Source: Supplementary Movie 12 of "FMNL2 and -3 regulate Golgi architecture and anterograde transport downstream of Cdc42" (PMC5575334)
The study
The authors ask where the actin-assembling formins FMNL2 and FMNL3 sit in cultured mouse and monkey cells, how the small GTPase Cdc42 affects this, and what the formins do at internal membranes and in membrane traffic. They use tagged proteins, RNA interference and gene knockout.

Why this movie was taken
It accompanies the part on endosomes and lysosomes, and follows FMNL2 at the cell edge and inside the cell over time. A mouse NIH 3T3 fibroblast on fibronectin transiently expresses FMNL2-EGFP and mCherry-Cdc42-L61, a constitutively active Cdc42. Live epifluorescence, shown in grey. Left: FMNL2-EGFP, whole cell. Middle: mCherry-Cdc42-L61, same cell. Right: FMNL2-EGFP enlarged from the white rectangle in the left panel. There are 121 frames; the printed clock runs from 00:00 to 10:13, probably minutes:seconds (about 5 s per frame). Scale bars are drawn in the middle and right panels, but their lengths are not stated.

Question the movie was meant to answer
Where is FMNL2-EGFP at the moving cell edge and in the cytoplasm over time, and how does this compare with active Cdc42?

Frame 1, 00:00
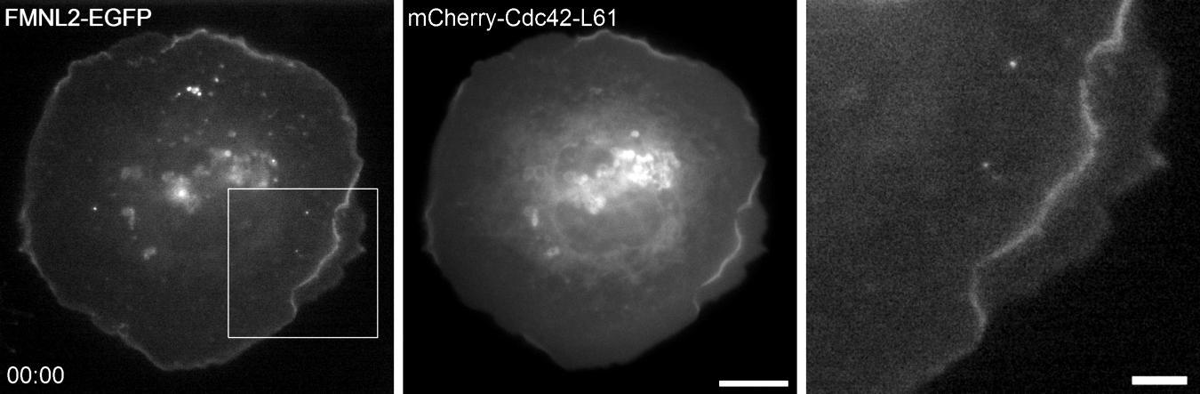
This fibroblast builds its flat, spreading edge from actin filaments. Arp2/3 complex branches them, and formins such as FMNL2 elongate them at the membrane. From other work, FMNL2 is held folded and inactive until GTP-bound Cdc42 binds its N-terminal half, while an N-terminal myristate helps anchor it to membrane; the EGFP sits at the other end, leaving that lipid site free. Cdc42-L61 cannot readily hydrolyse GTP, so it should keep signalling to FMNL2. The movie asks where the formin then goes, at the edge and on internal membranes.

The cell is already spread into a disc with no dominant front, and FMNL2 lines most of its perimeter as a thin rim, as expected for a protein at protruding membrane. Cdc42-L61 marks parts of the same rim but is also spread through the cytoplasm. Both proteins concentrate on clustered perinuclear structures, probably endosomal or Golgi-related membranes, and FMNL2 also labels scattered puncta, possibly vesicles.

In the enlarged region, the strongest FMNL2 line lies behind a faint outer margin, and Cdc42-L61 follows that line. It is probably the tip of a ruffle folded back, or of a new lamellipodium over an older one, though overlapping membrane would also brighten it in epifluorescence.

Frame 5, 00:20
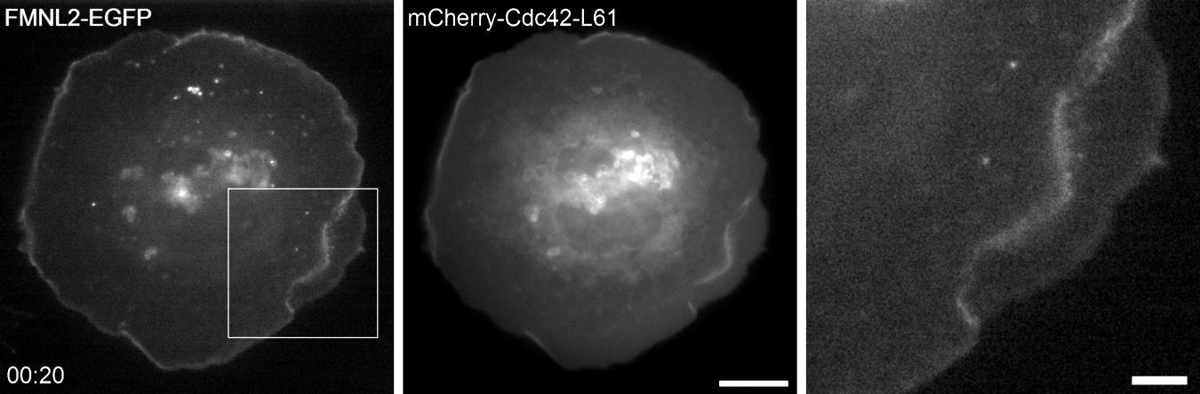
The cell is carrying a ruffle backward over its own sheet. The FMNL2 line in the enlarged region moves toward the cell centre step by step, by roughly half the local scale bar along its middle, while the outer margin barely moves. That favours a folding-back ruffle over my alternative of a new lamellipodium advancing over an older one. Cdc42-L61 shifts inward along the same line, so both proteins probably stay on the ruffle membrane as it travels.

The FMNL2 line also broadens and dims, and the Cdc42 line fades. The ruffle may be tilting or lifting out of focus, or FMNL2 may be leaving its membrane; epifluorescence cannot separate these. Constitutively active Cdc42 evidently does not fix FMNL2 at one position. The outer margin keeps only a weak FMNL2 rim and is not advancing.

The perinuclear structures and the two puncta nearby hardly move, so there is no sign yet of vesicle transport feeding this edge.

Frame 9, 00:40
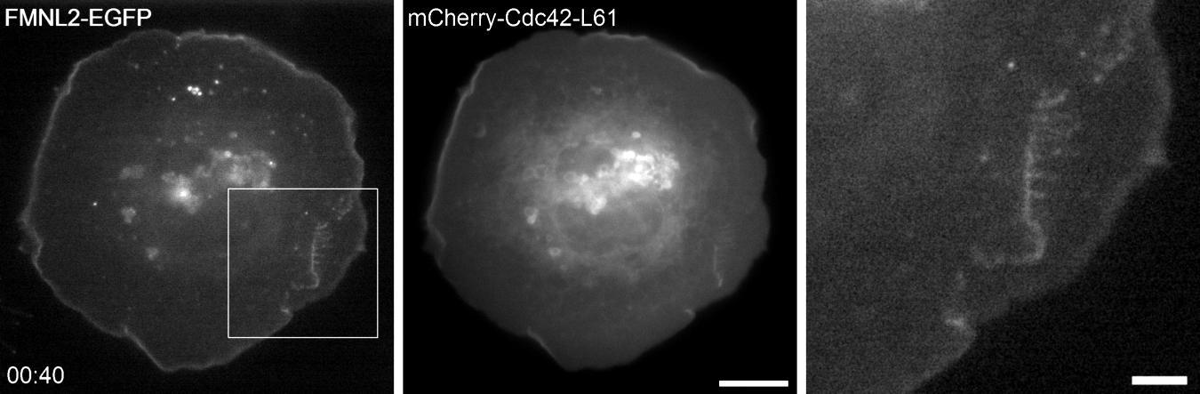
The cell is ending this ruffle: the folded membrane slows, then crumples and breaks up over the sheet. The FMNL2 line moves inward by a little more than another half of the local scale bar, fastest in the first few seconds. It then narrows into a thin line with short teeth pointing back toward the outer margin, while both ends split into fragments and puncta. The renewed sharpness suggests the ruffle tip has settled toward the cell surface, so tilt or focus probably explains part of the earlier broadening.

The teeth may be membrane pleats, or FMNL2 along small actin bundles; without an actin marker I cannot tell. Some puncta could be FMNL2 on pinched-off membrane, but I see no ring-like macropinosome, so uptake remains a guess.

Cdc42-L61 fades to a thin trace of the middle segment. Its contrast on the FMNL2-marked structures nearly halves while that of FMNL2 hardly changes, so active Cdc42 leaves or dilutes first and the formin stays on the collapsing fold.

Meanwhile the outer margin, still with only a weak FMNL2 rim, fills its notches and creeps outward by up to about 0.15 of the local bar. Slow protrusion is therefore already under way outside the collapsing ruffle.

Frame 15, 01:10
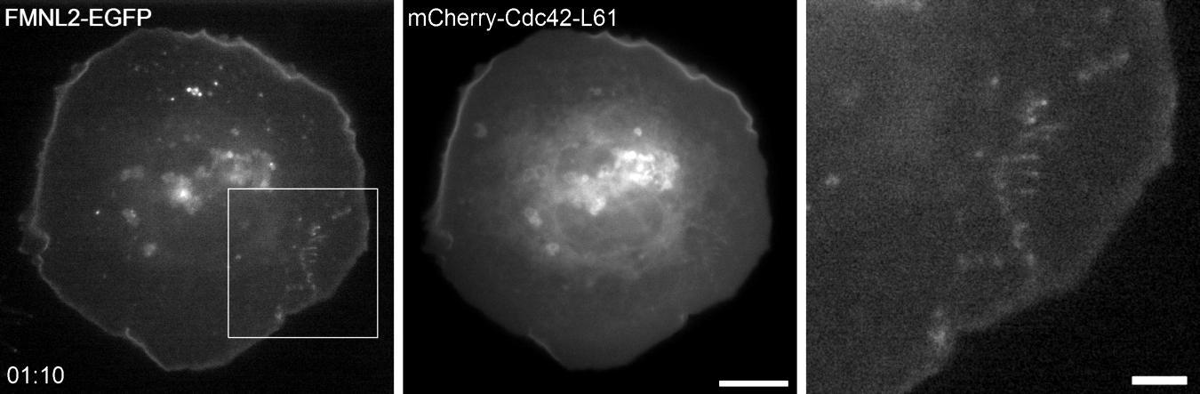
The cell is dismantling the stalled ruffle. The FMNL2 line creeps inward more slowly than before and fades, while the side teeth first lengthen because their outer ends lag behind it. By 01:10 the continuous line is largely gone, leaving near-parallel rungs and a row of puncta. FMNL2 is therefore lost from the continuous front sooner than from the teeth. The rungs may be pleats trailing from the folded membrane, or FMNL2 on small actin bundles, as before. Nearby puncta drift inward over a similar distance, so retrograde actin flow probably carries some of this material.

Cdc42-L61 fades faster but does not disappear. A faint line still follows FMNL2 at 00:50 to 00:55, and weak rungs in the same places as those of FMNL2 remain by 01:10, when Cdc42 contrast there is about a quarter of the FMNL2 contrast, down from about three quarters at the start. FMNL2 is thus retained longer than active Cdc42 on the same folded membrane, rather than losing it outright.

Meanwhile the outer margin smooths and keeps advancing slowly, by about a tenth of the local bar and more at its upper end, with a broader FMNL2 rim. Both proteins become clearer along the neighbouring upper edge, where active Cdc42 may be helping recruit FMNL2.

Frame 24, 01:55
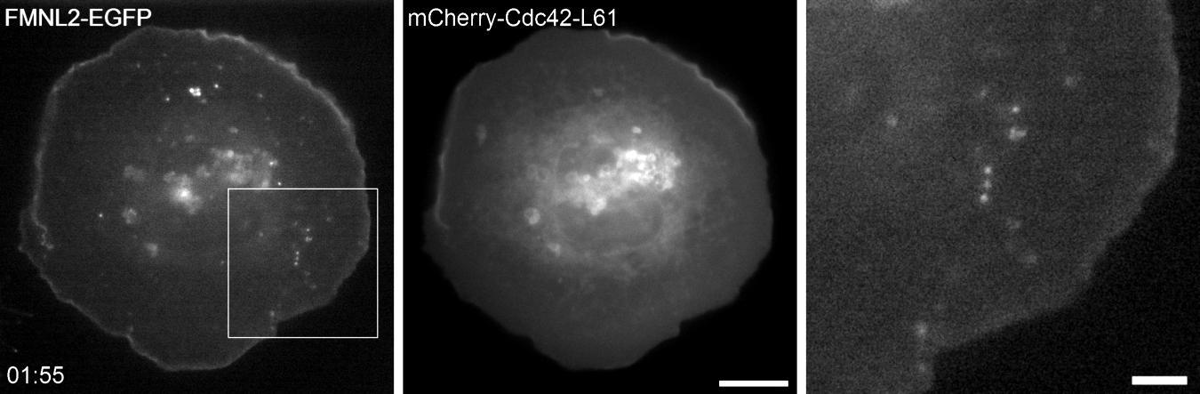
The cell is condensing the ruffle remnants into compact bodies. FMNL2 rungs shorten and the gaps between them clear, leaving a row of three separate puncta and a bright clump. The longest rung holds its length until about 01:30, then its outer end draws inward much faster than its inner end, while the slanting fragment nearest the margin shrinks to one faint spot. Membrane pleats closing into tubules or vesicles would do this; so would FMNL2-decorated actin bundles disassembling from their outer ends. The remnants still drift slowly inward, as retrograde flow would predict.

Weak Cdc42-L61 still matches these remnants, but its contrast falls to about a seventh of that of FMNL2 by 01:55. The remnants therefore keep the formin while active Cdc42 is progressively lost or diluted.

One punctum behaves differently: after barely moving, it travels over a local scale bar between about 01:35 and 01:50, running around the cell rather than with the inward drift. This is probably a vesicle under motor transport, the first seen here. A weak Cdc42-L61 spot accompanies it, most clearly before and early in the run, so both proteins may share this membrane.

The outer margin goes on advancing, by roughly a tenth to a quarter of the bar along most of its length, with only a weak FMNL2 rim and no Cdc42-L61 line. Slow protrusion here does not need either protein strongly enriched.

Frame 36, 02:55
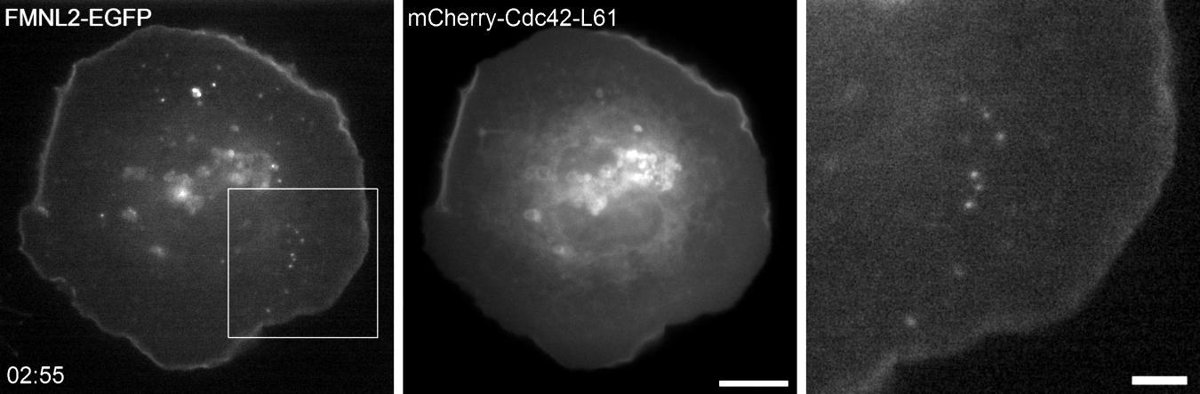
The cell has finished condensing the ruffle remnants and is reshaping its margin. The FMNL2 clump rounds into one punctum by about 02:25, the three-punctum row creeps inward by only about a fifth of the local scale bar, and fainter neighbours disappear. Round puncta lasting this long fit small vesicles or membrane remnants better than disassembling actin bundles, though neither is proven. Slowing drift suggests they are leaving the region of strong retrograde flow.

The margin beside them advances by up to about a third of the local bar with a broad, weak FMNL2 rim, while the edge beyond the notch retracts further, so protrusion and retraction coexist. On the opposite upper flank, both proteins strengthen together from about 02:25 although the edge barely moves, or even draws in slightly: joint enrichment does not guarantee advance and may reflect ruffling.

Inside that flank, a Cdc42-L61 body that has been crescent- or ring-like for about two minutes tightens to a dot and grows a thin tail, pointing toward the cell centre by 02:55. It is probably a large endosome or macropinosome sending out a tubule. FMNL2 there is very faint, only slightly above its surroundings, so this membrane is far richer in active Cdc42 than in the formin.

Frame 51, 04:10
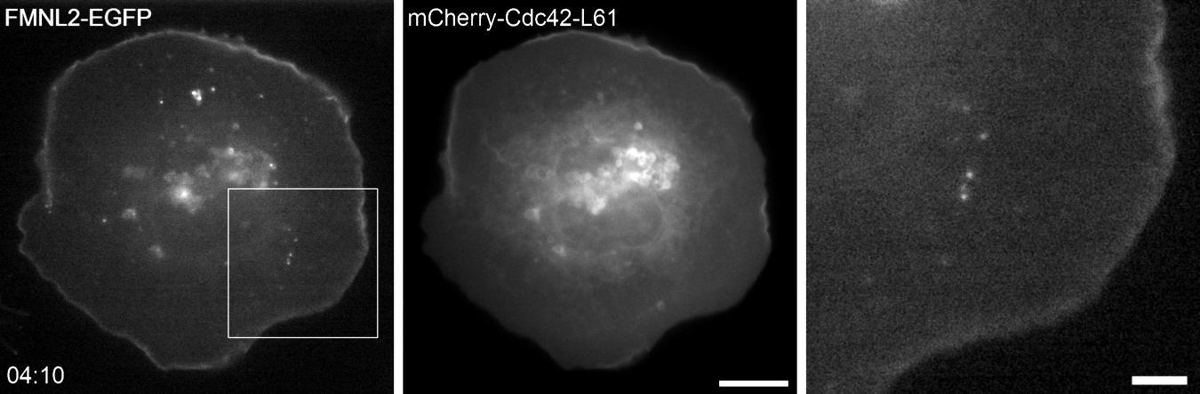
The cell is moving its active edge sites around the perimeter. On the side facing the enlarged region, the margin dents inward between about 03:30 and 04:00, and FMNL2 brightens along the dent and the edge beside it. By 04:10 the dent is shallower and its FMNL2 rim broader. Cdc42-L61 also strengthens there by 04:00, so both proteins are probably recruited as the membrane retracts, folds or restarts protrusion; folded membrane alone could also brighten both. On the opposite flank both weaken while its upper part moves slightly outward, again separating enrichment from advance.

The ruffle remnants persist as a tighter three-punctum row that barely drifts. The punctum near the notch fades out by about 03:35, through dissociation, fusion or loss of focus.

The Cdc42-L61 tail grows into a long, thin, curving tubule by 03:30 and reaches vesicle-like rings near the nucleus by about 03:40. It forks at 03:50 to 04:00 and is a single, fainter strand again by 04:10. Bending and branching strengthen the endosomal-tubule reading and suggest pulling along more than one microtubule. FMNL2 rises only marginally above its surroundings along the tubule, so active Cdc42 on a membrane does not by itself recruit FMNL2 as strongly as at the edge.

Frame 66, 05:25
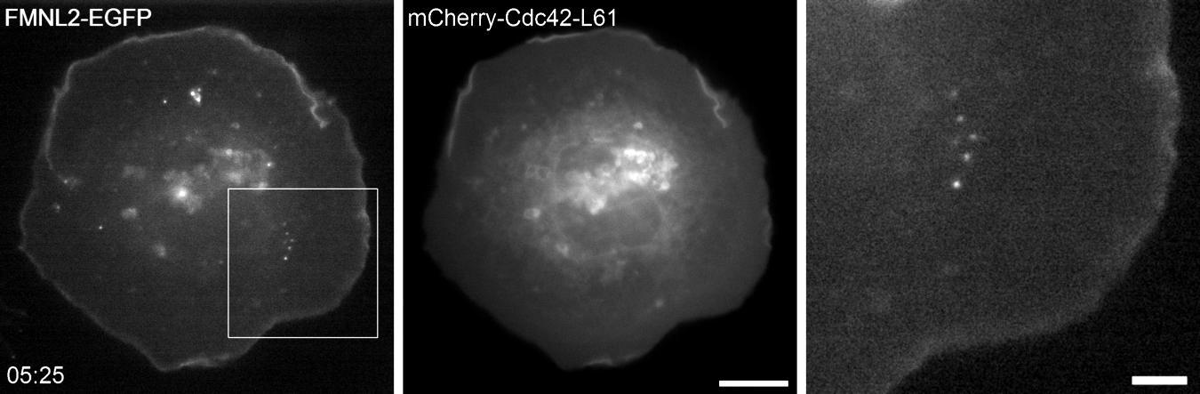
The cell is sending out new lamellipodium beyond its older edges while folding another ruffle inward. Facing the enlarged region, the margin dents again by 04:35, with FMNL2 and Cdc42-L61 bright along the dent. At 04:50 a weaker margin extends beyond that line, and by 05:00 it has largely filled the dent, leaving FMNL2 strongest behind it. Retraction or folding thus precedes renewed advance.

On the upper flank nearest this region, both proteins strengthen in a line that hooks by 04:50 and moves inward as a crumpled fold. This repeats the first ruffle, now with Cdc42-L61 clearly retained. Across the cell, the notch fills with lamellipodium while the old FMNL2 edge remains inside, then fades at its lower end beside puncta, probably another source of remnants.

The older puncta no longer look inert: by about 04:55 the lower two have become one brighter spot with roughly their summed signal, and the row shifts around the cell by up to a third of the local bar, suggesting vesicle clustering or fusion. The Cdc42-L61 tubule shrinks to a short arc by about 04:20, and by 04:50 to 05:00 several separate Cdc42-L61 spots lie in the same area. That would fit fission into vesicles, though the steps between are too faint to follow.

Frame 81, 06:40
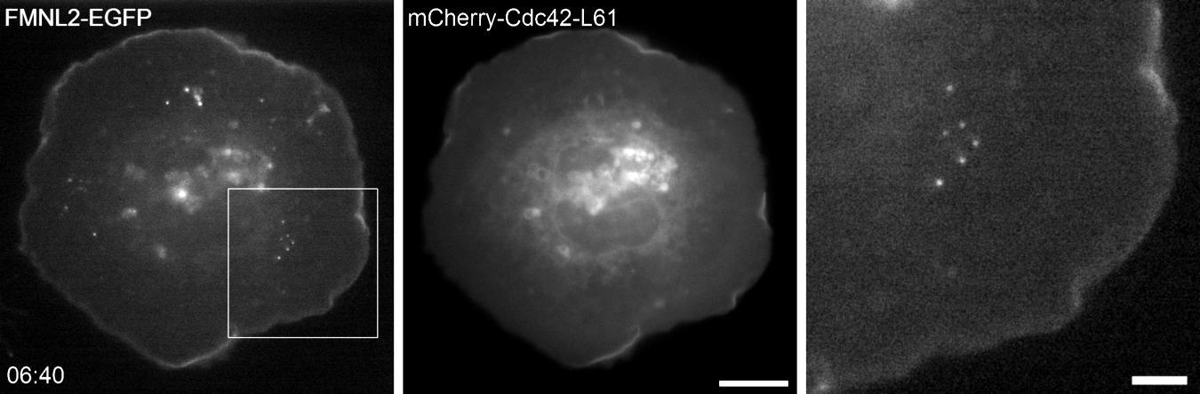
The cell is breaking up its second large ruffle while folding and extending other parts of its edge. On the upper flank, the ruffle becomes an isolated curved segment by 06:15, then mostly FMNL2 puncta and fragments by 06:40. Cdc42-L61 marks the segment at 06:15 but is reduced to a faint spot by the end. FMNL2 again outlasts most of the visible active Cdc42, though cytoplasmic haze could hide a weak Cdc42 signal.

Facing the enlarged region, FMNL2 condenses into a slanting line where the margin dents from about 06:15, and Cdc42-L61 joins it. The lower flank also draws in, by roughly a third of the local bar between 05:25 and 06:15, and both proteins become strong along it as it does so. By 06:40 a bright segment lies behind a weaker margin, so this stretch too probably folds back while thin lamellipodium extends outside it.

The older puncta are now six distinct spots. The lowest, formed from the earlier two, stays a single bright spot and shifts toward the cell centre between 06:15 and 06:30 by about a quarter of the local bar. It has not come apart, which supports true fusion or stable docking and suggests individual vesicle movement. The bright cluster near the upper edge also loosens into separate spots.

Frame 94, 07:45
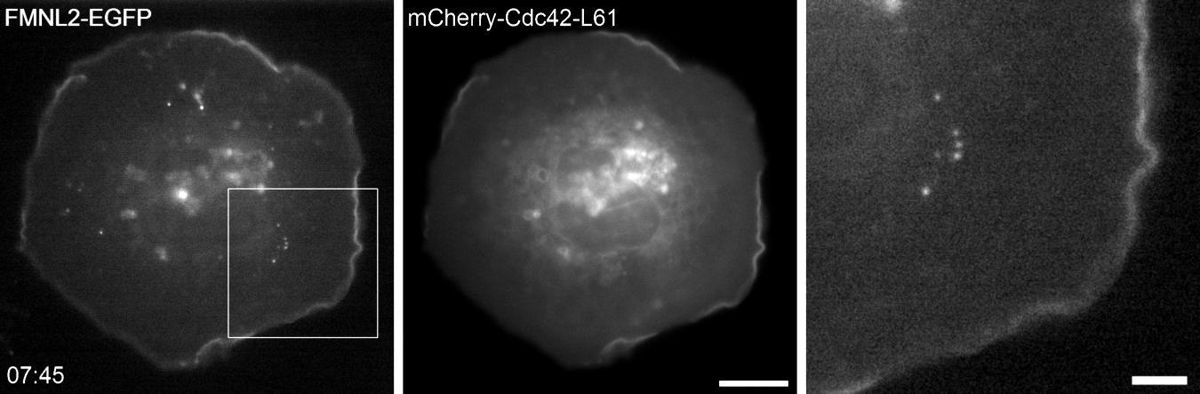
The cell is pulling in the margin facing the enlarged region after briefly extending it. It fills the slanting dent by about 07:00 and smooths its edge by 07:10, with FMNL2 in a broad, weak band. From 07:25 the edge buckles and draws in by roughly half the local scale bar, mostly by 07:45, while FMNL2 sharpens into a bright, wavy line. Cdc42-L61 strengthens along the same line, where its cytoplasmic haze now ends, so the cell boundary itself probably retracts. Both proteins may be recruited here, but an upturned edge would also stack membrane and brighten them.

The opposite upper flank forms an inward fold around 07:00 to 07:25 carrying both proteins, then flattens it. The lower flank develops a short hooked line with both, supporting the predicted fold.

The older puncta drift about a quarter of the local bar toward the cell centre, and three close into a tight row without visibly merging. This supports clustering of separate vesicles or remnants rather than fusion.

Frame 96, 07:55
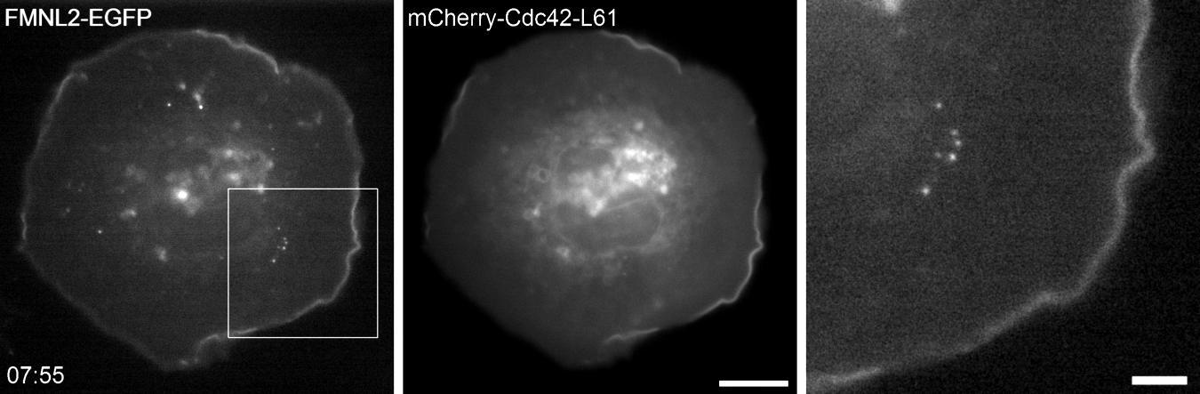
The cell is spreading its retraction around the corner of the margin facing the enlarged region. The stretch just beyond the first buckle draws in by about a quarter of the local scale bar over 10 seconds, while the pointed kink itself barely moves, so it may be held more firmly, perhaps by adhesion. As this stretch moves, FMNL2 narrows from a broad, weak band into a brighter, continuous line, and Cdc42-L61 strengthens along it too. The same pairing with inward movement suggests that the edge is tilting up or folding, which would stack membrane, though extra recruitment could contribute.

Above the kink, a very faint margin lies outside the FMNL2 line as it bows inward. This qualifies my reading of simple cell-boundary retraction: part of the line may be a ruffle moving back over remaining thin lamellipodium.

The older puncta stay separate; the lowest of the tight three shifts slightly toward the cell centre, loosening the row and again arguing against fusion.

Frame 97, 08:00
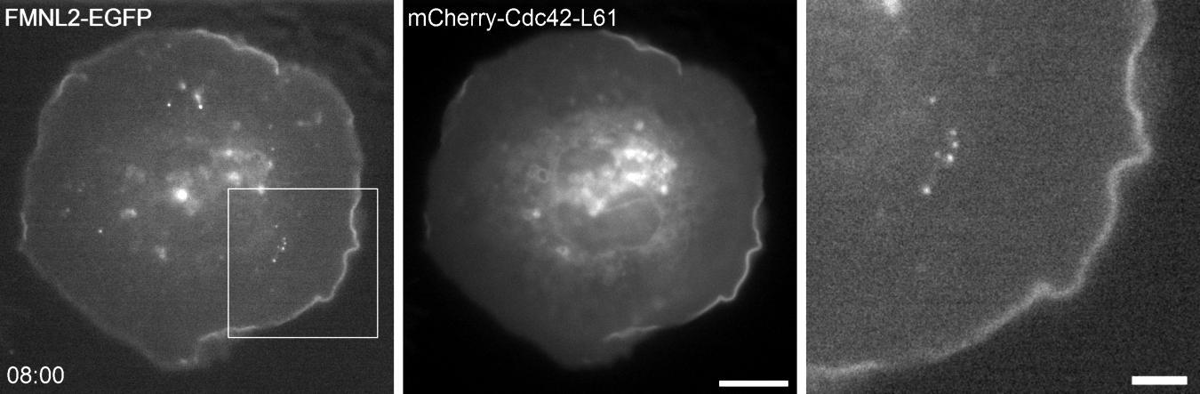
The cell keeps folding and drawing in the margin facing the enlarged region, and the two sides of the pointed kink now seem to do this differently. Above the kink, the FMNL2 and Cdc42-L61 lines bow slightly further inward, while a thin veil carrying faint cytoplasmic Cdc42-L61 stays outside them. This strengthens the reading of a ruffle moving back over remaining lamellipodium. Below it, both lines draw in by up to about a quarter of the local scale bar in five seconds and no veil is visible beyond them, so the boundary itself probably retracts or curls up. The kink shifts only slightly, still consistent with firmer anchorage, and a second notch sharpens at the next corner.

FMNL2 looks brighter overall, but so does the background outside the cell, so this is not evidence of recruitment. On the lower flank, the hooked Cdc42-L61 fold straightens and broadens, perhaps flattening. The older puncta stay separate and barely move.

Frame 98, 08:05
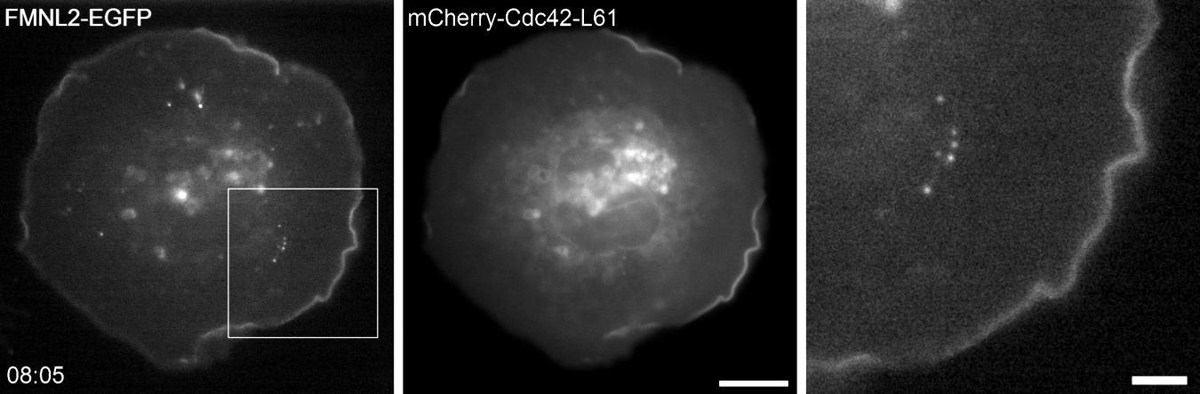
The cell has nearly paused its retraction facing the enlarged region. Below the pointed kink, the FMNL2 and Cdc42-L61 lines draw in by only about a tenth of the local scale bar, after up to a quarter in the previous five seconds, and the second notch stays put. Inward pull may now be balanced by adhesion or by local actin assembly, though one five-second step cannot tell a stop from a brief hesitation. Above the kink, the line still bows slightly inward behind the thin Cdc42-L61 veil, so the ruffle there probably continues to fold over lamellipodium.

FMNL2 and the background outside the cell dim together, which confirms that the earlier brightening was not recruitment. On the lower flank, the Cdc42-L61 fold weakens along its length toward the kink and gathers into a broader patch at its inner end. A faint lobe carrying weak FMNL2 lies outside it, so the fold is probably collapsing inward over remaining lamellipodium rather than flattening onto the edge. The older puncta remain separate; only the uppermost shifts slightly toward the cell edge.

